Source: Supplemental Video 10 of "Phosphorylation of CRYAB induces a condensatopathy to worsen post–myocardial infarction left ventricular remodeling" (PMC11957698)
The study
The authors ask how phosphorylation of CRYAB at serine 59 affects the protein's behaviour, using human heart tissue, mice and cultured cells. R120G is a CRYAB mutation that causes human disease; S59A replaces serine 59 with alanine, so that this site cannot be phosphorylated.

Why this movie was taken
It belongs to a set of live-cell light-activation (optoDroplet) tests of CRYAB variants. HEK293A cells, about 24 h after transfection, express a CRYAB variant fused to mCherry (red, shows where the fusion protein is) and Cry2 (a plant protein that responds to blue light). From the order in which the text cites the videos, this one should be the R120G+S59A double mutant; the caption does not name it. Single panel, confocal, 40x objective; 488 nm light activates Cry2 and 561 nm images mCherry. The assay is reported over 300 s of blue light; no clock is printed and the frame interval is not given. No cell outlines or nuclei are marked. Scale bar 20 µm.

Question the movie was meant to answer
How is the red fusion protein distributed in the cells, and does its distribution change or not during blue-light exposure?

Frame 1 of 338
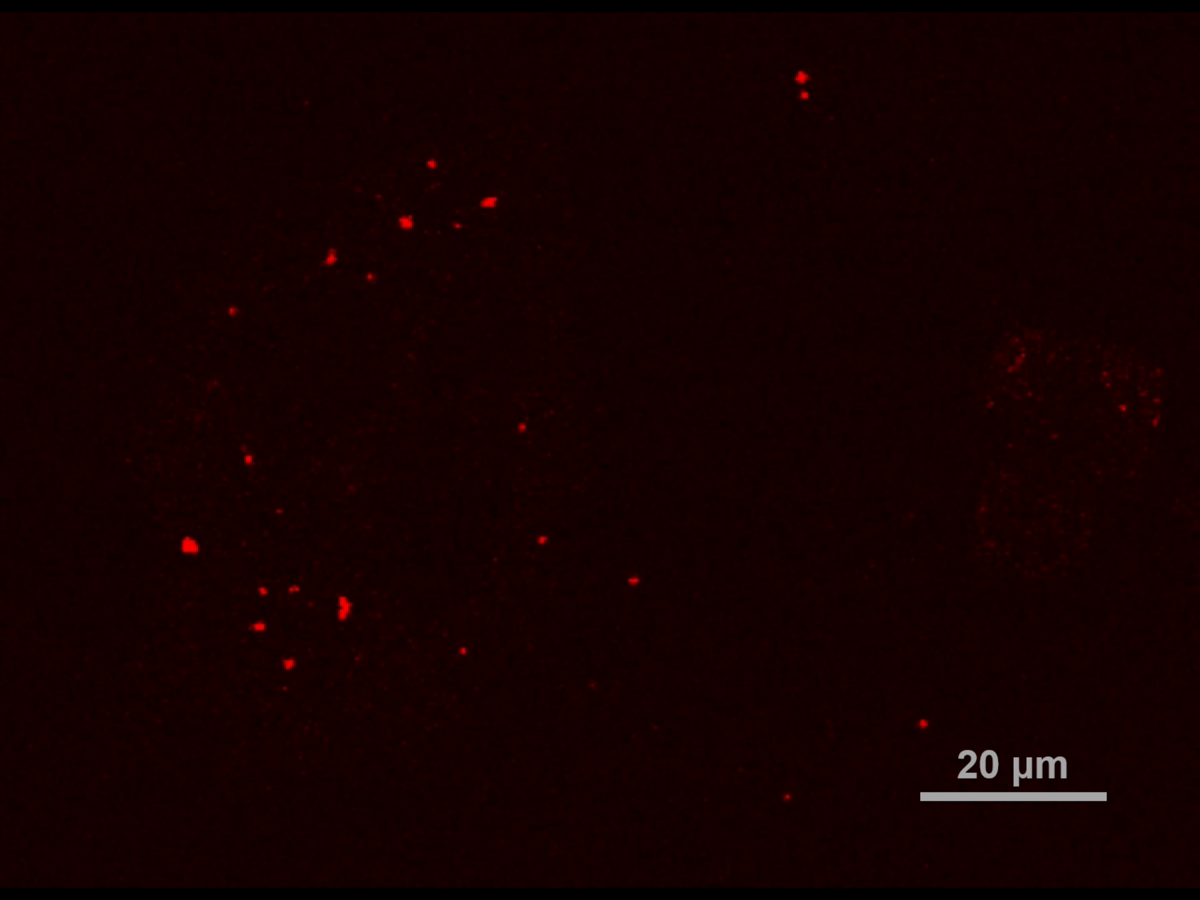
CRYAB is a small heat-shock protein that assembles into large, exchanging oligomers and binds misfolding clients, in heart muscle notably desmin and other sarcomeric or cytoskeletal proteins. The R120G mutation disturbs this assembly, giving larger oligomers in vitro [PMC3638400], and in other work drives CRYAB into aggregates that cause cardiomyopathy. In the presumed double mutant here, S59A also removes a phosphorylation site, so the test is whether blocking that site changes R120G's tendency to condense or aggregate. Cry2 supplies the push: under blue light it self-associates, raising local CRYAB valency, and a condensation-prone partner should then gather from the dilute pool into droplets within seconds to minutes.

The fusion protein is already unevenly distributed. One large cell, about 50 by 70 µm, holds a very faint cytoplasmic pool that thins over rounded central areas, probably nuclei or large vacuoles. Compact foci, mostly about 1 µm across and a few up to 2–3 µm, sit in the surrounding cytoplasm. Their material state cannot be read from one frame. A few other foci, including a close pair, lie beyond this cell's outline and may belong to neighbours or to debris. A smaller separate cell carries fine, weak puncta without large foci, although its mean signal per area is no lower than the large cell's. The foci probably formed before illumination, but the light's onset is unmarked, so very early Cry2 clustering remains possible.

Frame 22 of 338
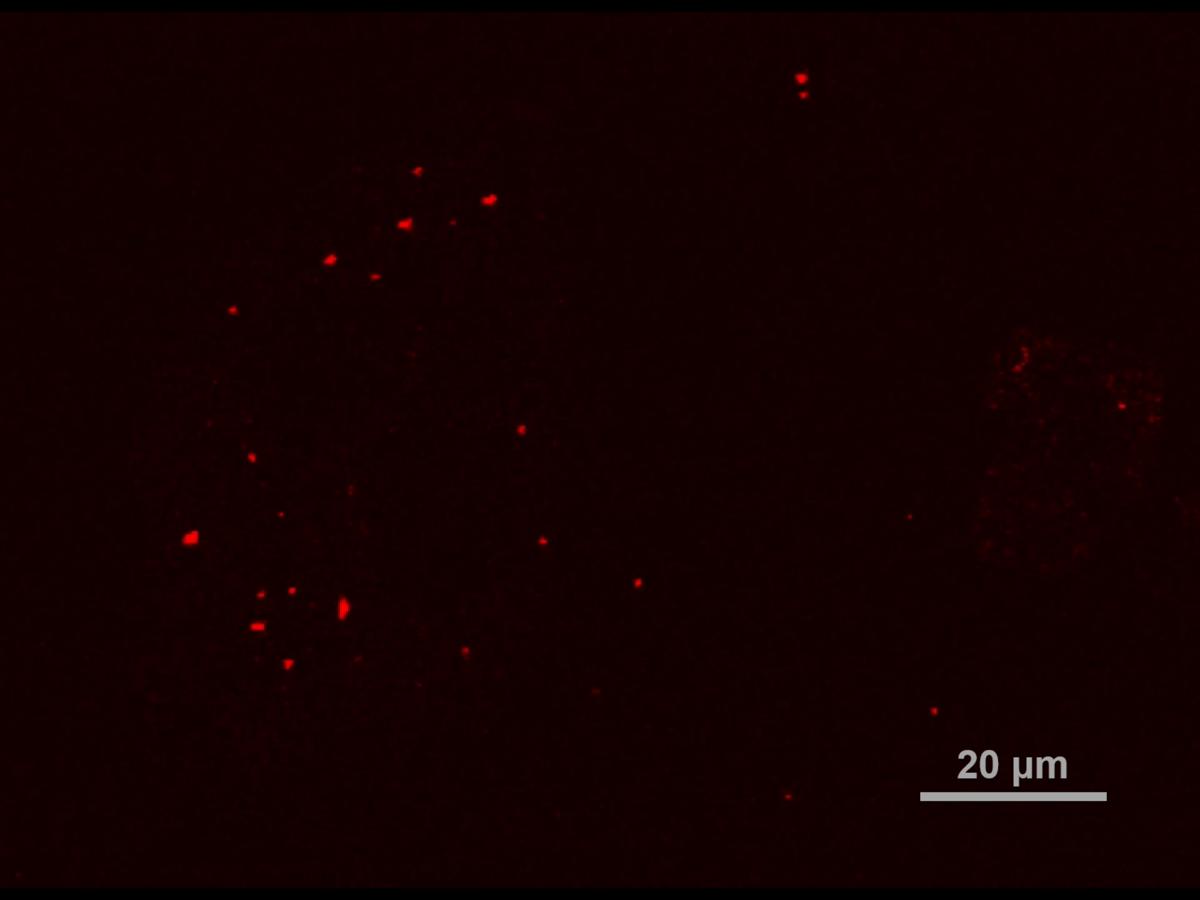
The fusion protein stays in the assemblies it already occupied, and the blue-light push on Cry2 has not yet produced a clear new population of droplets. Nearly every bright focus can be matched to its earlier self, with no obvious growth, which favours foci that formed before illumination over ones assembling now.

The foci are not locked in place. Most shift by less than about 0.5 µm and the largest by about 0.8 µm, but one at the upper edge of the large cell and an isolated one near the scale bar each move roughly 1.5–2 µm. Such uneven displacement argues against stage drift alone. Inside the cell it probably reflects cytoplasmic jostling or transport; the isolated focus lies beyond the cell's outline, so its motion may have another cause. The lobed focus in the lower group looks more compact, but rotation or a small focus change could do this as easily as fusion.

The smaller cell's puncta and the faint background look slightly dimmer, but so does the empty space between cells, so little of this can be read as bleaching or as recruitment from the dilute pool.

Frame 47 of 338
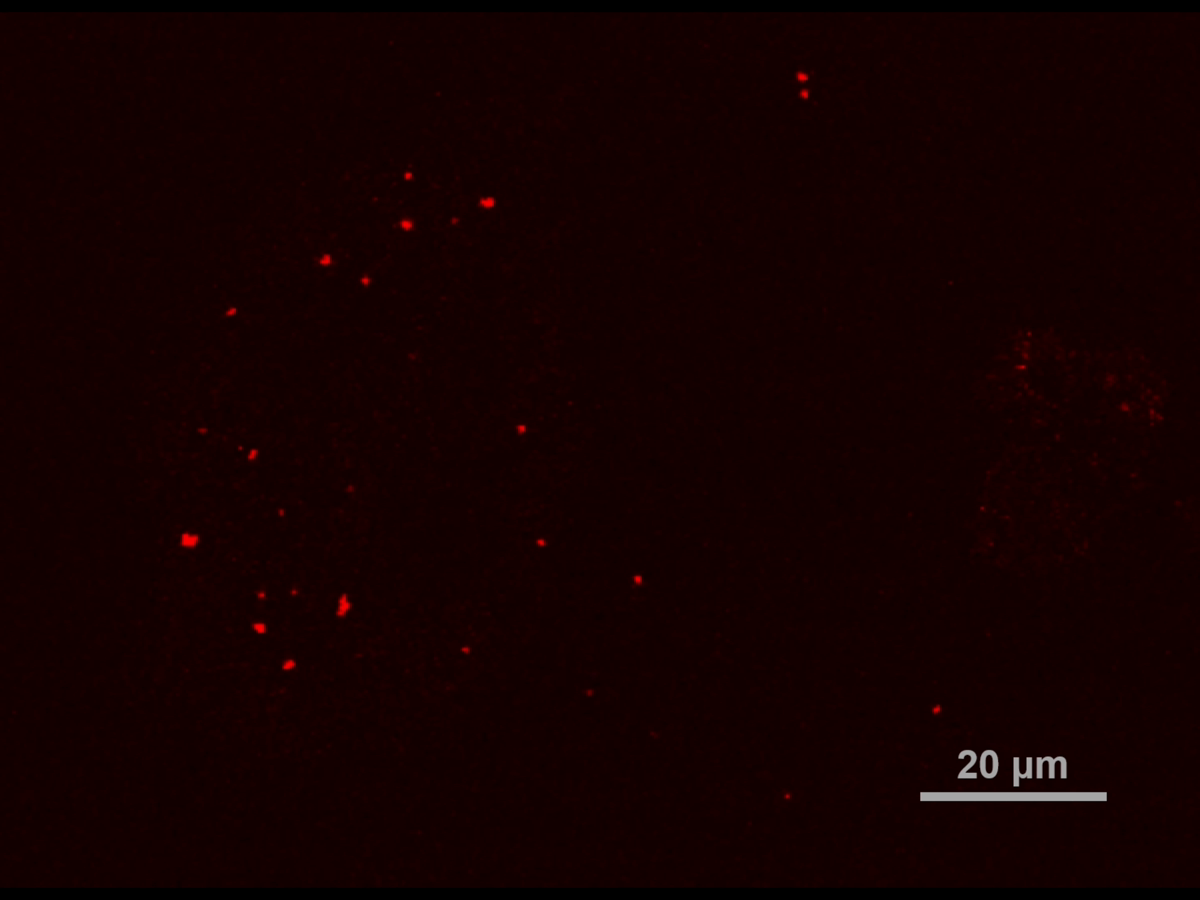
The fusion protein remains held in its existing assemblies, and continued imaging has not triggered a wave of condensation. The bright foci persist with no consistent growth. The two largest in the lower group keep their irregular, lobed outlines, and the isolated close pair, under 2 µm apart, stays separate. Liquid droplets that touch usually fuse and round up, so the lasting lobes fit poorly fusing or gel-like material, although bodies this small are barely resolved and the pair may never actually make contact.

A few weak puncta become easier to see on the left side of the large cell, including one beside an established focus, and they persist through the later part of the interval. Slow, local Cry2-driven clustering could explain them, but faint signal was already there, so movement into focus is at least as likely.

Two neighbouring foci near the upper edge move about 1 µm while others barely shift, again suggesting local cytoplasmic motion. The smaller cell's fine puncta rearrange without coarsening into larger bodies.

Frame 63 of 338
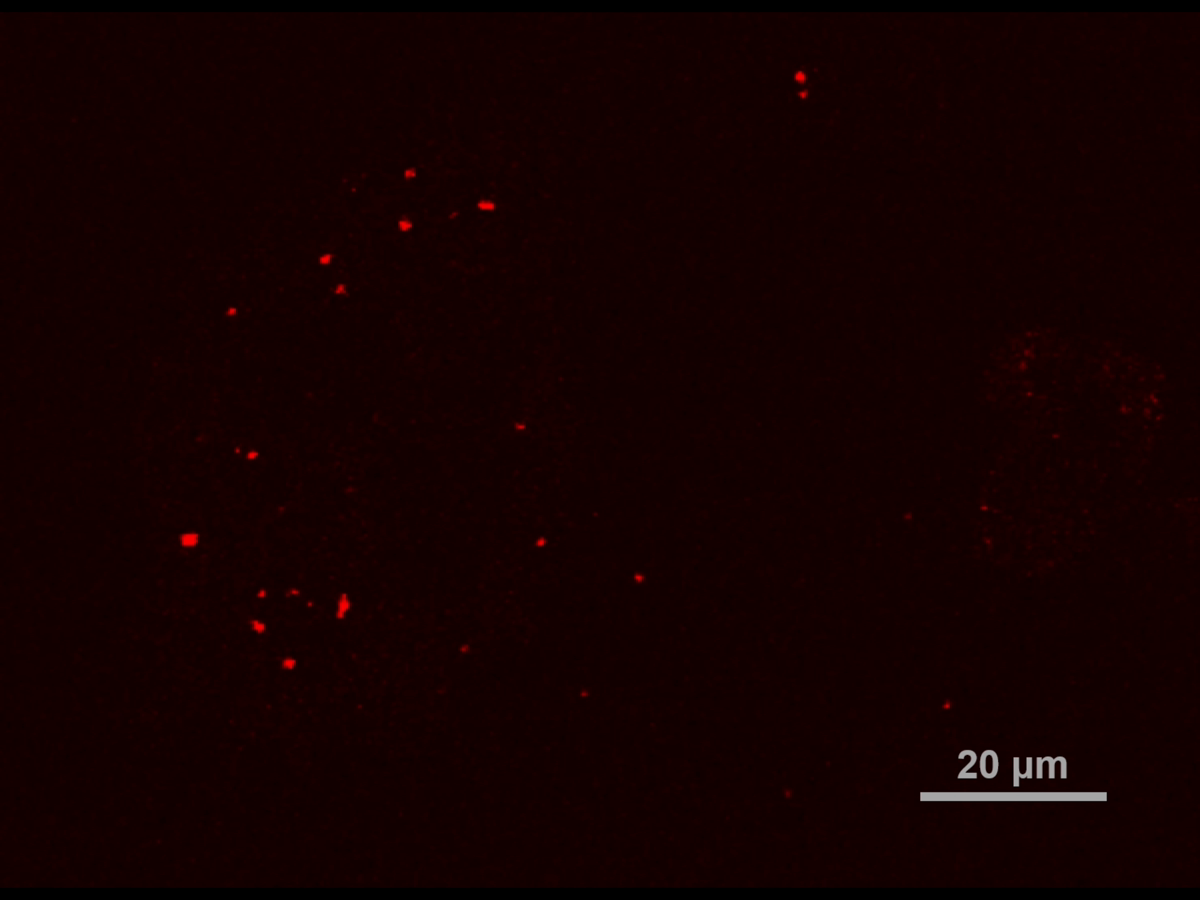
The fusion protein still sits in its pre-existing assemblies, and what changes is mainly where a few of them lie, not how much protein they hold. One focus near the upper-left edge travels about 3 µm toward a brighter neighbour in two steps, then stays about 3.6 µm away without merging. The isolated focus near the scale bar moves about 1 µm, while most others barely shift. Inside the cell, cytoplasmic flow or motor-driven transport is probably carrying individual assemblies. The near-standstill afterwards reflects repeated images, so I would not read a speed or a true pause from it.

A weak punctum appears beside the elongated lower focus and persists, but several other weak puncta fade, which fits movement through the focal plane better than net condensation. The elongated focus keeps its shape. The largest one now looks more compact, so its outline is weaker evidence for gel-like material than I suggested earlier. The smaller cell's puncta remain fine.

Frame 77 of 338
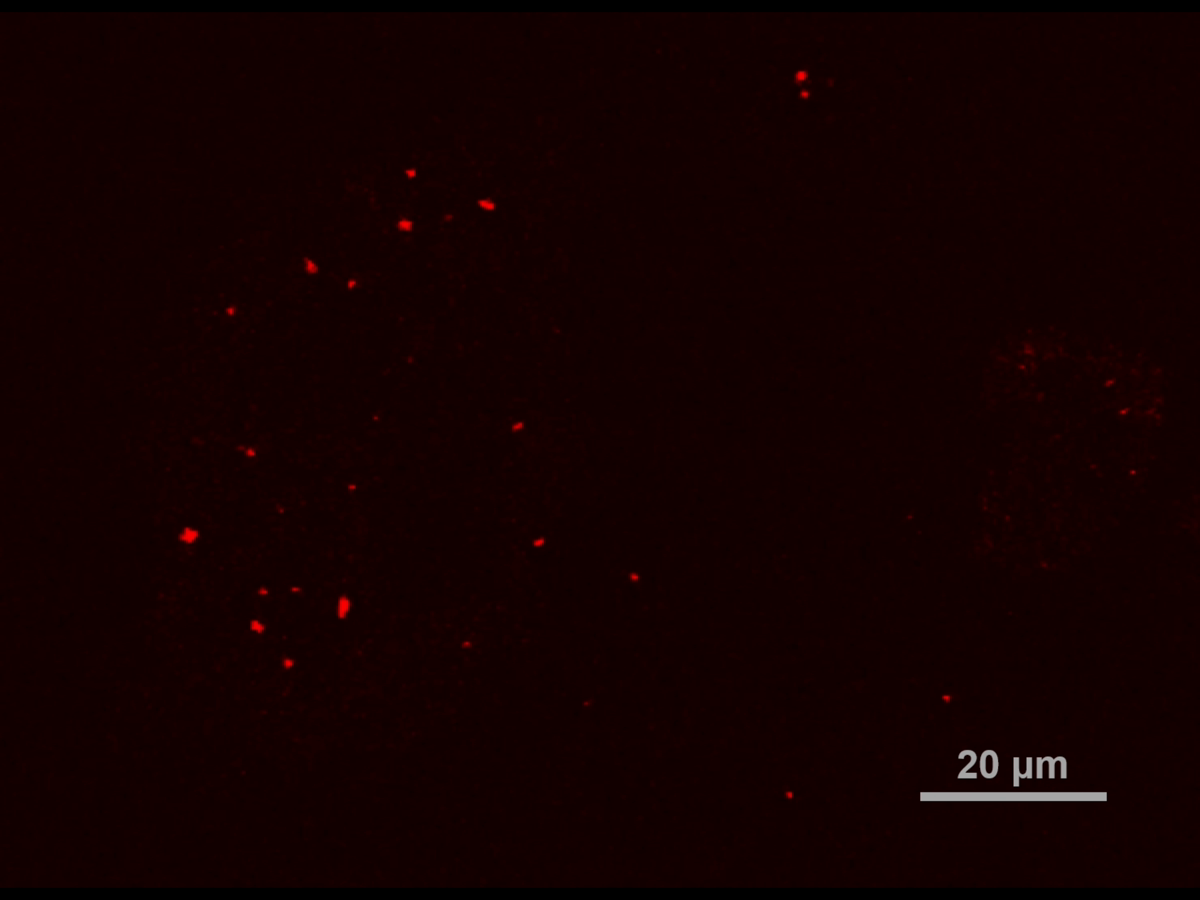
The fusion protein stays in its established assemblies, and the clearest activity is still movement of individual ones. The two upper-left neighbours, which had approached without merging, now separate from about 3.6 to 4.8 µm. The weaker one shifts first in small steps, then the brighter one moves almost 2 µm the opposite way in the last step. Opposite movements so close together rule out stage drift and suggest local cytoplasmic flow or transport, with no sign of a lasting link between them.

The largest focus, compact for most of the interval, is lobed again at the end. Its compact look was therefore temporary, perhaps from rotation or focus, and not evidence of rounding up; neither shape settles its material state.

A weak punctum inside the large cell appears, fades and returns, and an isolated focus left of the scale bar brightens in place. Established foci show no matching growth, so passage through the focal plane remains likelier than a light-driven wave of condensation. The smaller cell's puncta rearrange but stay fine.

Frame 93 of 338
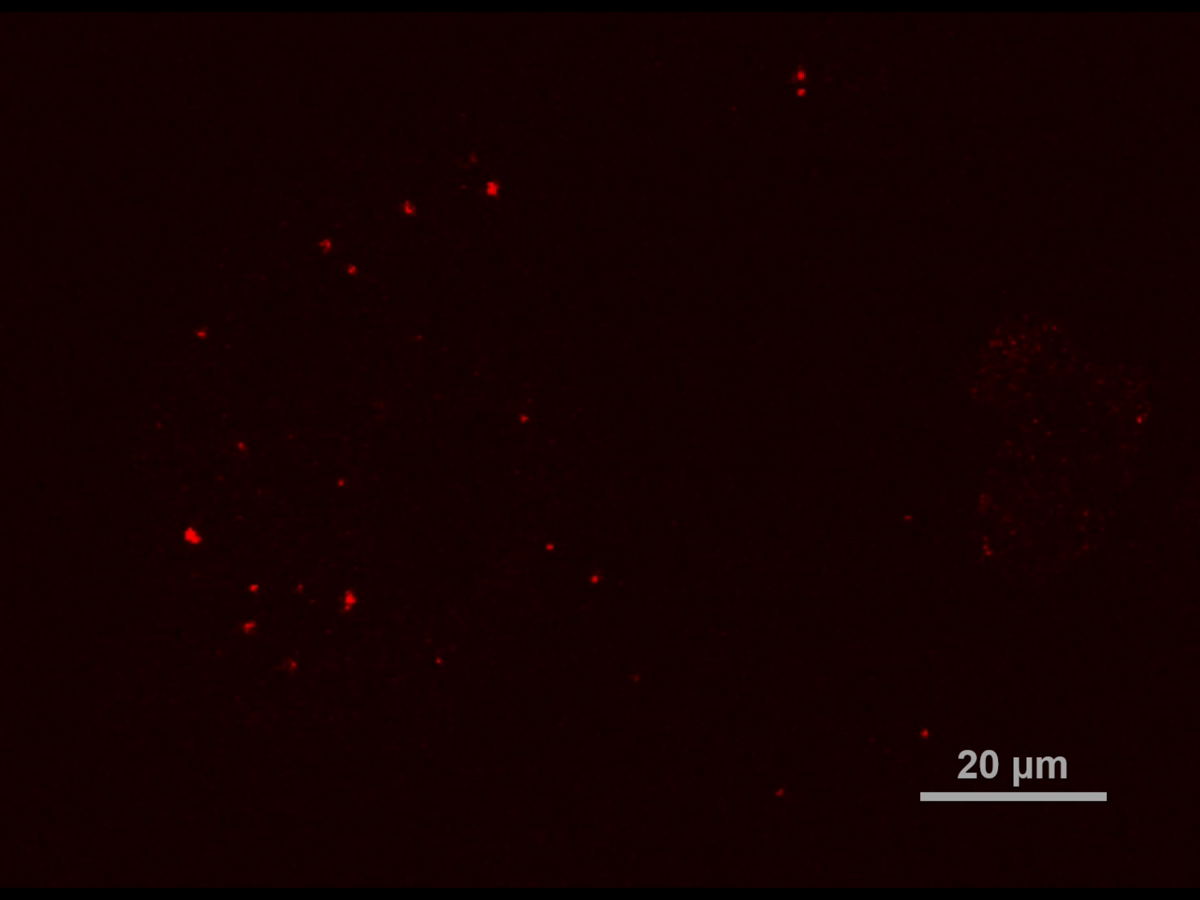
The fusion protein stays in discrete assemblies, but both cells are rearranged more than in any earlier interval, and the change comes in one step at the end. Outlying foci are displaced about 4–5 µm, including the isolated one near the scale bar, while upper foci shift 1.5–3 µm in other directions and the largest barely moves. The median displacement is about 1 µm, several times that of any earlier step. The smaller cell shifts as a whole by about 1.2 µm at the same step, yet the isolated close pair stays within about 0.4 µm of its place. Simple stage drift cannot do this. Because two separate cells change together, a gap in the recording or a change of focal plane is likelier than a sudden cytoplasmic flow, and the step gives no speed.

In the large cell the foci and the diffuse pool both dim by about a quarter, and the topmost focus is no longer at its old site. Dissolution should have filled the pool as the foci dimmed, so a different optical slice explains this better. No focus enlarges as expected from fusion or recruitment, and the close pair is still two bodies.

The smaller cell keeps its overall brightness but shows more widespread fine puncta while several brighter ones fade, again fitting a new slice better than new clustering.

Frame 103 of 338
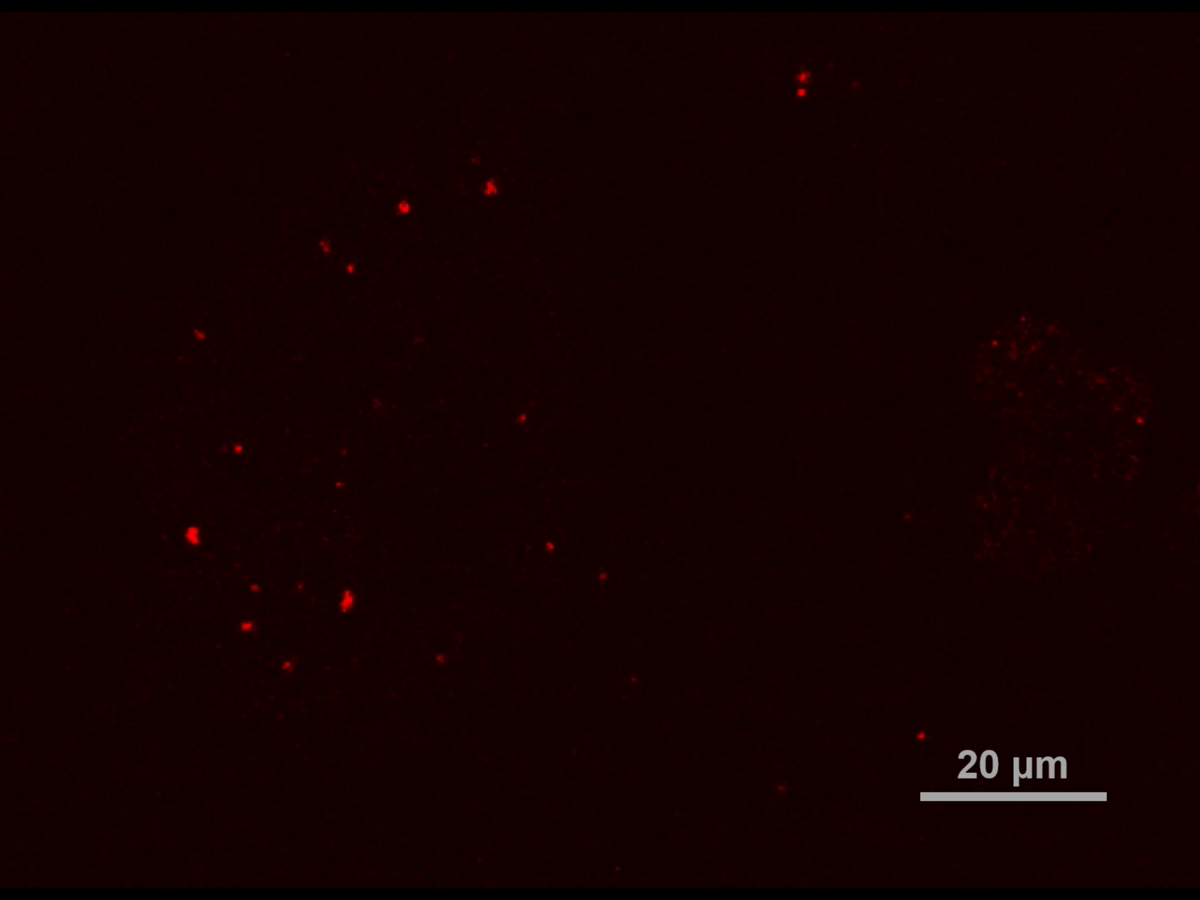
The fusion protein remains in its established assemblies, and the large displacement seen last time does not continue. The whole field, including the weak puncta, is static and then changes in one step late in the interval. Living cytoplasm does not freeze like that, so one image was held and the stillness is not a real pause.

Across that step most foci move about 0.5 µm or less, and the outer one right of the large cell about 1 µm while dimming. This fits renewed local jostling rather than sustained directed transport, and it shows how unusual the previous step was.

One upper focus and one on the left brighten while others fade, a mixture better explained by small movements in depth than by general recruitment or dissolution. The largest foci change outline slightly without rounding up or clearly growing, and the isolated pair stays separate. Weak puncta appear beside that pair, and the smaller cell's fine puncta redistribute without coarsening. Neither amounts to a light-driven wave of condensation.

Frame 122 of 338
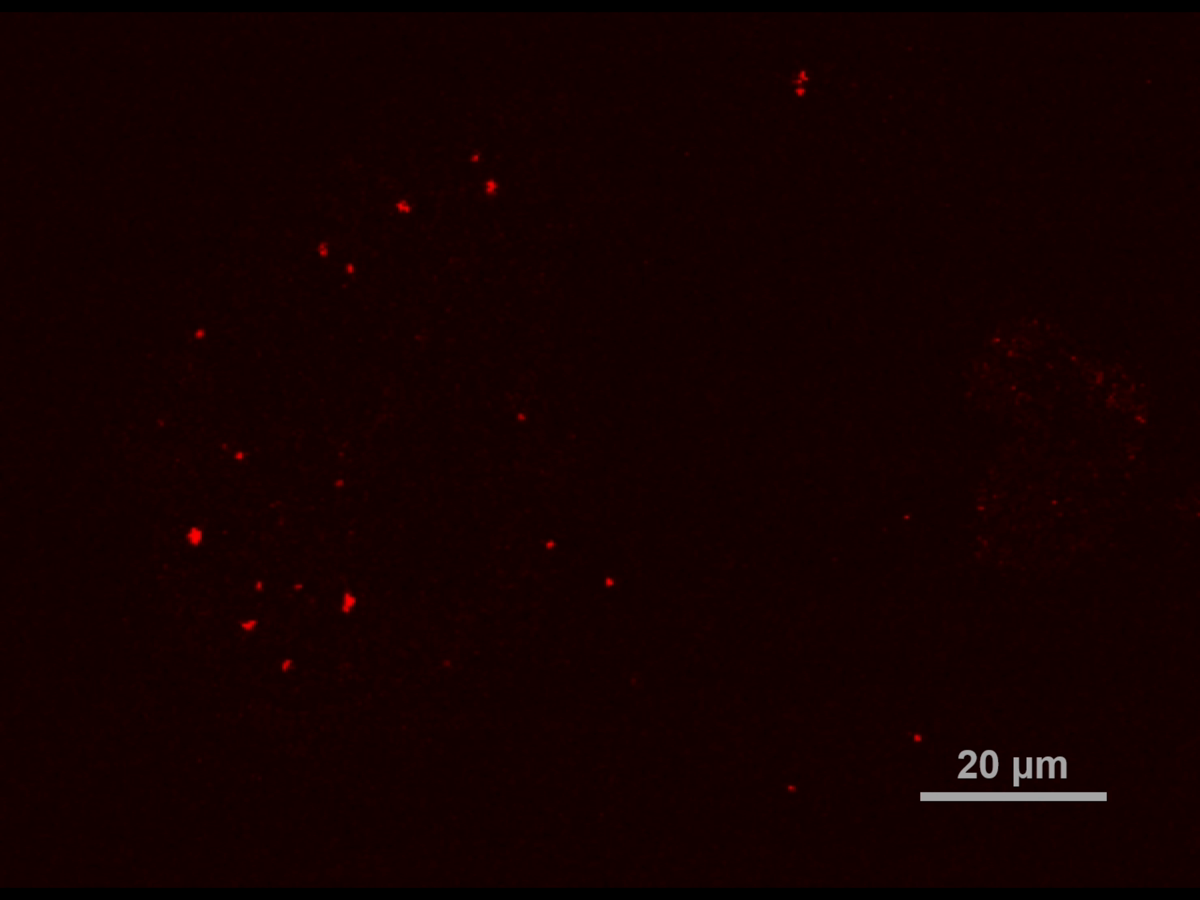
The fusion protein stays in its established assemblies, and light has still not drawn a new droplet population out of the dilute pool. The cytoplasm around them is only jostling: most foci move by less than 0.5 µm, while the outer one right of the large cell, one on the left, one below the lower group and an isolated one left of the scale bar each move about 1 µm.

The outer focus that dimmed earlier is bright again, and a weak punctum at the upper edge brightens about 3.6 µm from a brighter focus. It could be the topmost body lost from view earlier, but it lies more than 6 µm from that site, so this match is a guess. Meanwhile the focus below the lower group fades. Gains and losses together support movement in depth over dissolution or general recruitment.

The large lower focus becomes more irregular, then returns to an elongated outline, without rounding or growing. The isolated pair remains two bodies, although faint material now lies beside and between them. The weak puncta recently seen near the pair are gone, so they were not lasting new condensates. The smaller cell's puncta stay fine.

